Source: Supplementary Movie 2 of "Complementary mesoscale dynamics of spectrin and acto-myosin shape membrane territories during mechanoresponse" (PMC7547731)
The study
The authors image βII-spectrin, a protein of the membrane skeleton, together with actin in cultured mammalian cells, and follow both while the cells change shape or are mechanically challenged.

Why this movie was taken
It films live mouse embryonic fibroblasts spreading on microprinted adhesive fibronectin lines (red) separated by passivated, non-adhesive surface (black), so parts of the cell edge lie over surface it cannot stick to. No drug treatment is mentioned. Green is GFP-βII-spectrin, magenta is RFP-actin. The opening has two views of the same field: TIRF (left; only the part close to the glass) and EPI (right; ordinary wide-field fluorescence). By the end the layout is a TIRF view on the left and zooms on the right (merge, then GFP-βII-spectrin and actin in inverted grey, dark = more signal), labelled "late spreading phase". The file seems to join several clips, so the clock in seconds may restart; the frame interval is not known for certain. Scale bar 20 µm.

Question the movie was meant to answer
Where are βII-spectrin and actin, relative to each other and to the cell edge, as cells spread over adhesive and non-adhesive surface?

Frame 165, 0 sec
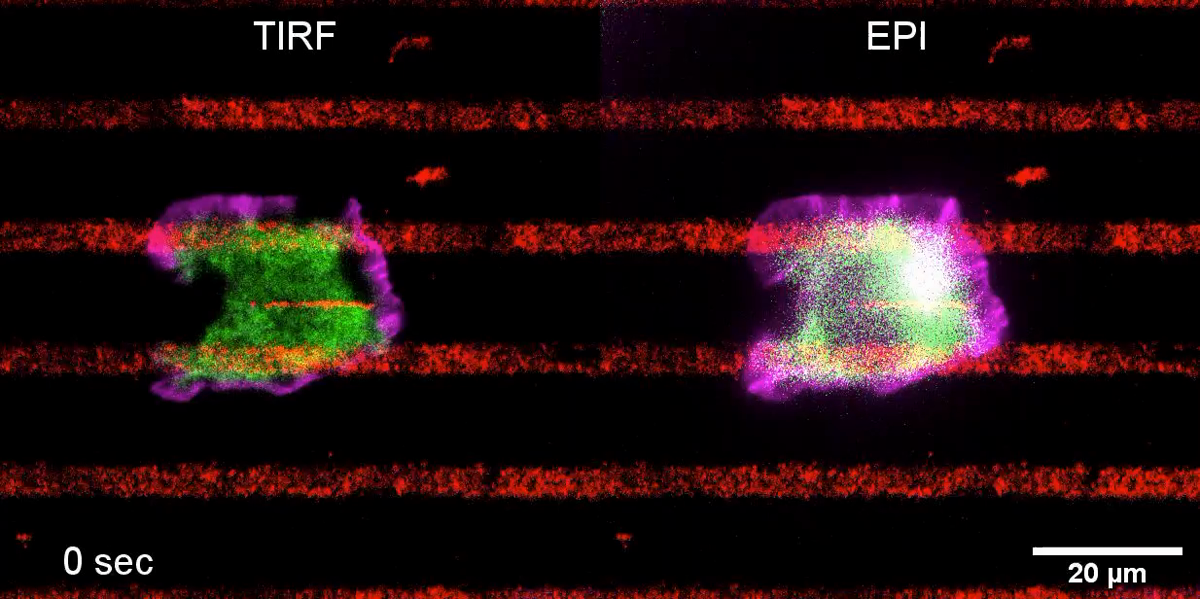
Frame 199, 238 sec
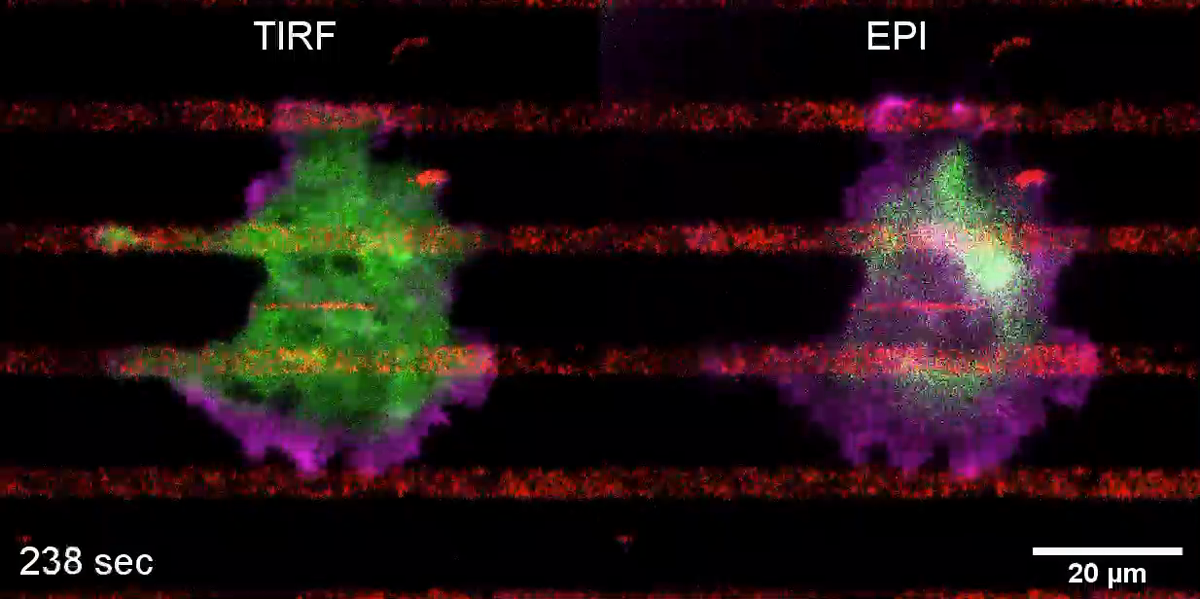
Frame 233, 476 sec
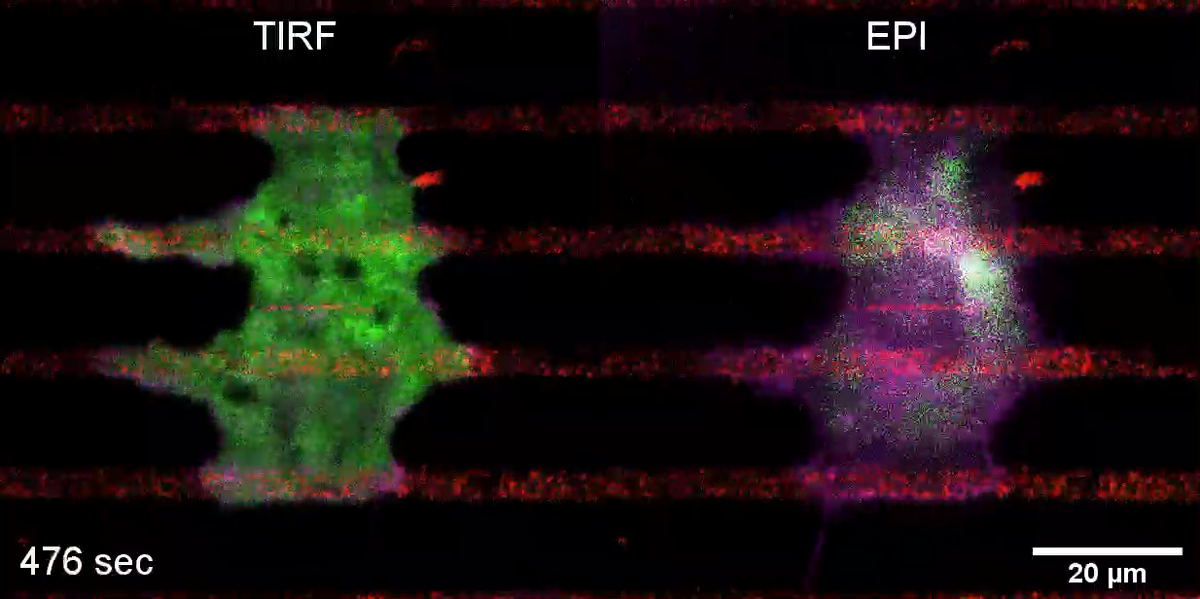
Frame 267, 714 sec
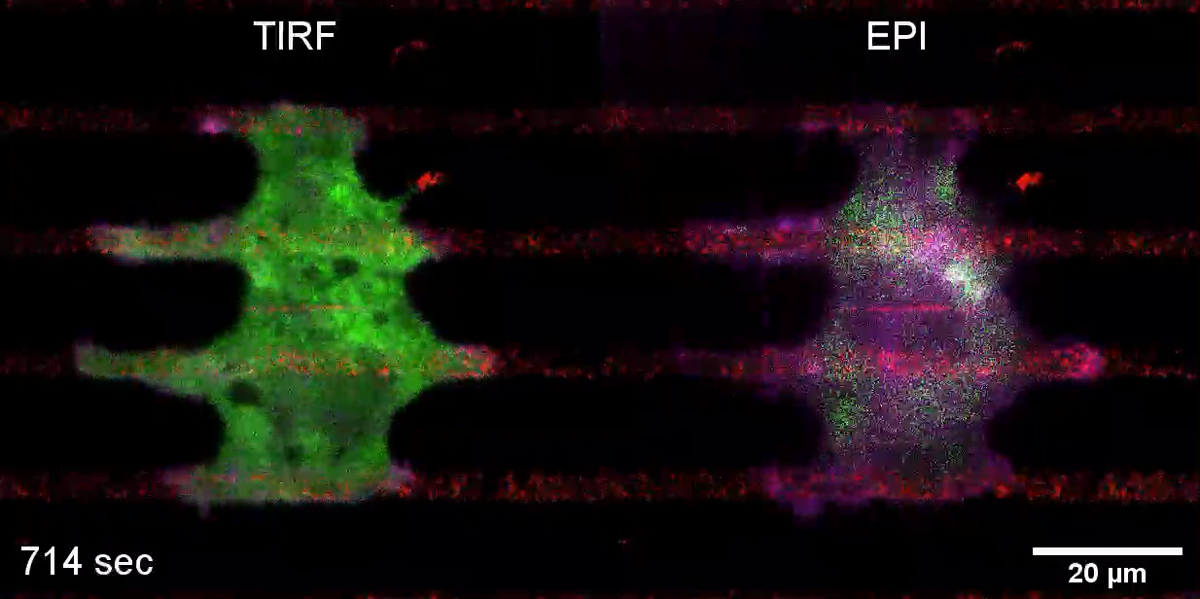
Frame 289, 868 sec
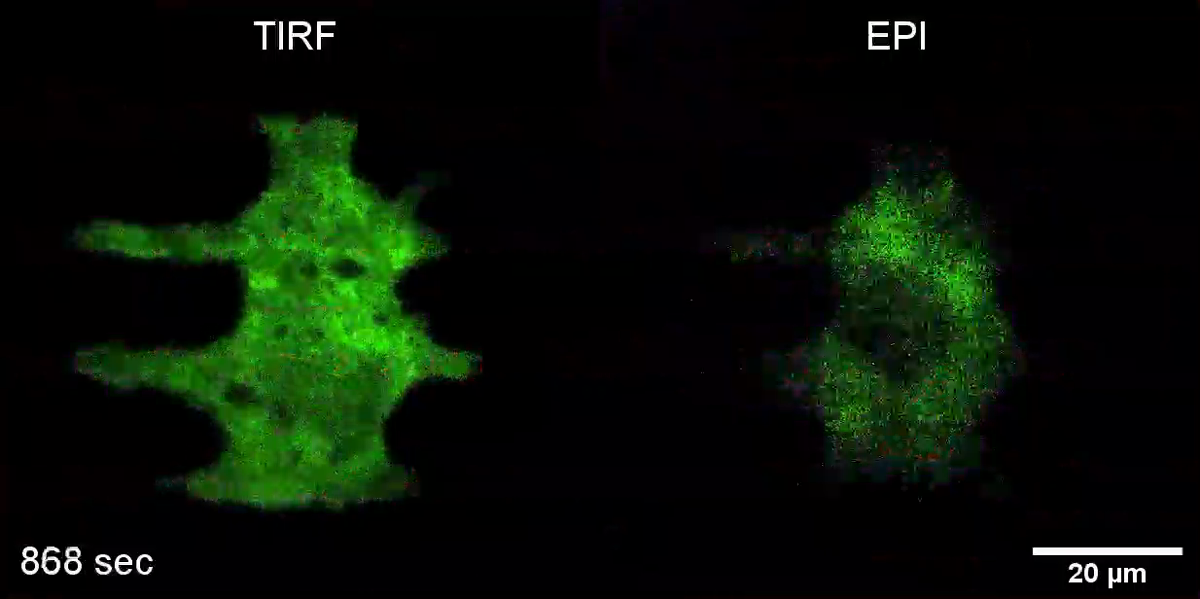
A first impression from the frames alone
The sign of edge curvature may predict which protein borders the edge. Seen: at 0 s the outward-bulging side has a spectrin-poor actin rim, while the inward-curved side, over the same kind of gap, has spectrin close to the border and no prominent actin rim in TIRF. When the bulging side collapses to an inward curve around 105 s, its broad actin rim is largely lost and the spectrin behind it lies closer to the border. By about 315–371 s, spectrin lies close to most inward arcs. Inference: adhesive surface alone cannot set the composition, because both edges lie over non-adhesive surface. Protrusive state, tension or curvature could. The late cell complicates this: its inward arc gains a thin actin cable and the dense spectrin falls behind.

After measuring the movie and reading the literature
Inward curve alone does not choose edge protein
In two filmed fibroblasts spreading over gaps, inward-curved edges that had pulled back carried spectrin while inward-curved edges that had not yet pulled back kept an actin rim, so the direction of the curve alone does not decide which protein is there, although it still matters somewhat.

What cannot be tested comes first: no frame imposes curvature without retraction, tension is not measured, and only two cells could be measured. Cause is therefore open.

The reader saw an actin rim on the right edge of a fibroblast and spectrin on its inward left edge, both over non-adhesive gap. The contrast is real: at 0 s actin is 101 against 12 and spectrin 19 against 70. The right edge then loses actin, retracts and gains spectrin. But it barely bulges: it is nearly straight or slightly inward when its actin is strongest, and actin halves before the inward bow deepens.

An earlier clip in the same file is the stronger test. In that cell 4 of 4 gap arcs became concave at 21-42 s with actin still high; actin halved 28-77 s later. A time-matched comparison within 21-154 s agrees in 2 of 2 cells: concave edges that had never retracted were actin-rich (132 and 91), concave edges that had retracted were not (19 and 30). So curvature sign alone does not choose the protein.

Several results speak against reading everything as history. A curvature-actin correlation of 0.14-0.46 remains in both cells after velocity, total retraction, edge age and time are included. After 315 s retraction no longer predicts actin but curvature does. Retracted convex edges keep more actin than retracted concave ones. Edge speed is a weak predictor here, and in the left arc of the reader's cell actin follows bow, not speed. The order of events also varies: in one arc actin fell before retraction, in another well after, and in 3 of 4 arcs spectrin rose before actin had halved. Geometry alone gives only 0.2%.

My reading is that lamellipodial presence or withdrawal dominates early, with curvature or pinning as a possible addition. The source paper already makes the first part: Fig 3d is this cell's kymograph marked protrusion, retraction and spectrin-rich curvature; Fig 3b is the first cell; Fig 3e,f an actin-rich inward curvature. Fig 2e,g plots both proteins against edge speed, and Supplementary Fig 2 shows both inward curvature types in eight lines. The authors added Fig 3 after a referee asked about negative curvature. A 2025 paper relates spectrin and actin to outline curvature in fixed cancer cells, without edge motion.

Left over are a delay and a residual curvature term in two cells: worth a larger measurement, not a finding.

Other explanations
1. Curvature sign alone decides. Against: 4 of 4 arcs in cell A, and early never-retracted concave edges rich in actin in 2 of 2 cells; actin-rich inward curvatures in the late cell (Fig 3e,f) and in the panels shown for several cell lines (Supp Fig 2). For: lowest actin and highest spectrin at concave edges overall. About 0.03.
2. Curvature (or pinning geometry) adds to history. For: residual correlations in both cells and all time windows; at the same early retraction class, convex edges keep more actin (82 versus 19; 72 versus 30). Against: retraction is coarsely binned, late convex points include adhesive tips next to lines, n = 2 cells. About 0.3.
3. Tension or load. For: spectrin sharpens at inward curvatures not enriched in actin during stretch (Fig 7b). Against: tension not measured in this movie; cannot be separated from pinning. About 0.25, overlapping rival 2.
4. Adhesive surface alone. Against: both edges lie over gap. About 0.02.
5. TIRF or band artefact. For: lifting can dim a rim; convex tips blur differently. Against: uniform-fill amplitude 0.2%; rims visible in EPI. About 0.05.
6. Bleaching/time. Explains part of the early-late contrast, but not the time-matched contrast. About 0.05 as main cause.

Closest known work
Nearest overall: PMC7547731 (source; passages and figures opened): same cells and same protrusion/retraction reading; no curvature-versus-history statistics found.
Nearest elsewhere: PMC12699370 (passages opened): spectrin bII and actin along the outline against curvature in fixed MDA-MB-231 cells; spectrin enriched where |k| < 0.2 per um. Differs: plots absolute curvature and has no edge motion or history.
PMC11231315 (passages opened): spectrin clusters, excluded from protrusions; no signed edge-curvature test in the passages read.
PMC12527913, PMC10482382 (abstract openings only): convex edges crawl, concave edges form actin cables; no spectrin mentioned.
Left as new: only the delay and the residual curvature term, in 2 cells.

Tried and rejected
Late-cell bow: failed (positive for a visibly inward arc), discarded; rim values only indicative. Instantaneous velocity as sole predictor: rejected. Recent displacement (28-70 s) as full explanation: rejected. All-time retraction plus edge age as full explanation: also rejected, curvature term remains. Geometry artefact: rejected on amplitude, though its rank correlation has the same sign (-0.44 to -0.47). Repeated frames: none flagged in clip B. Tension, and imposed curvature without retraction: cannot be tested here.

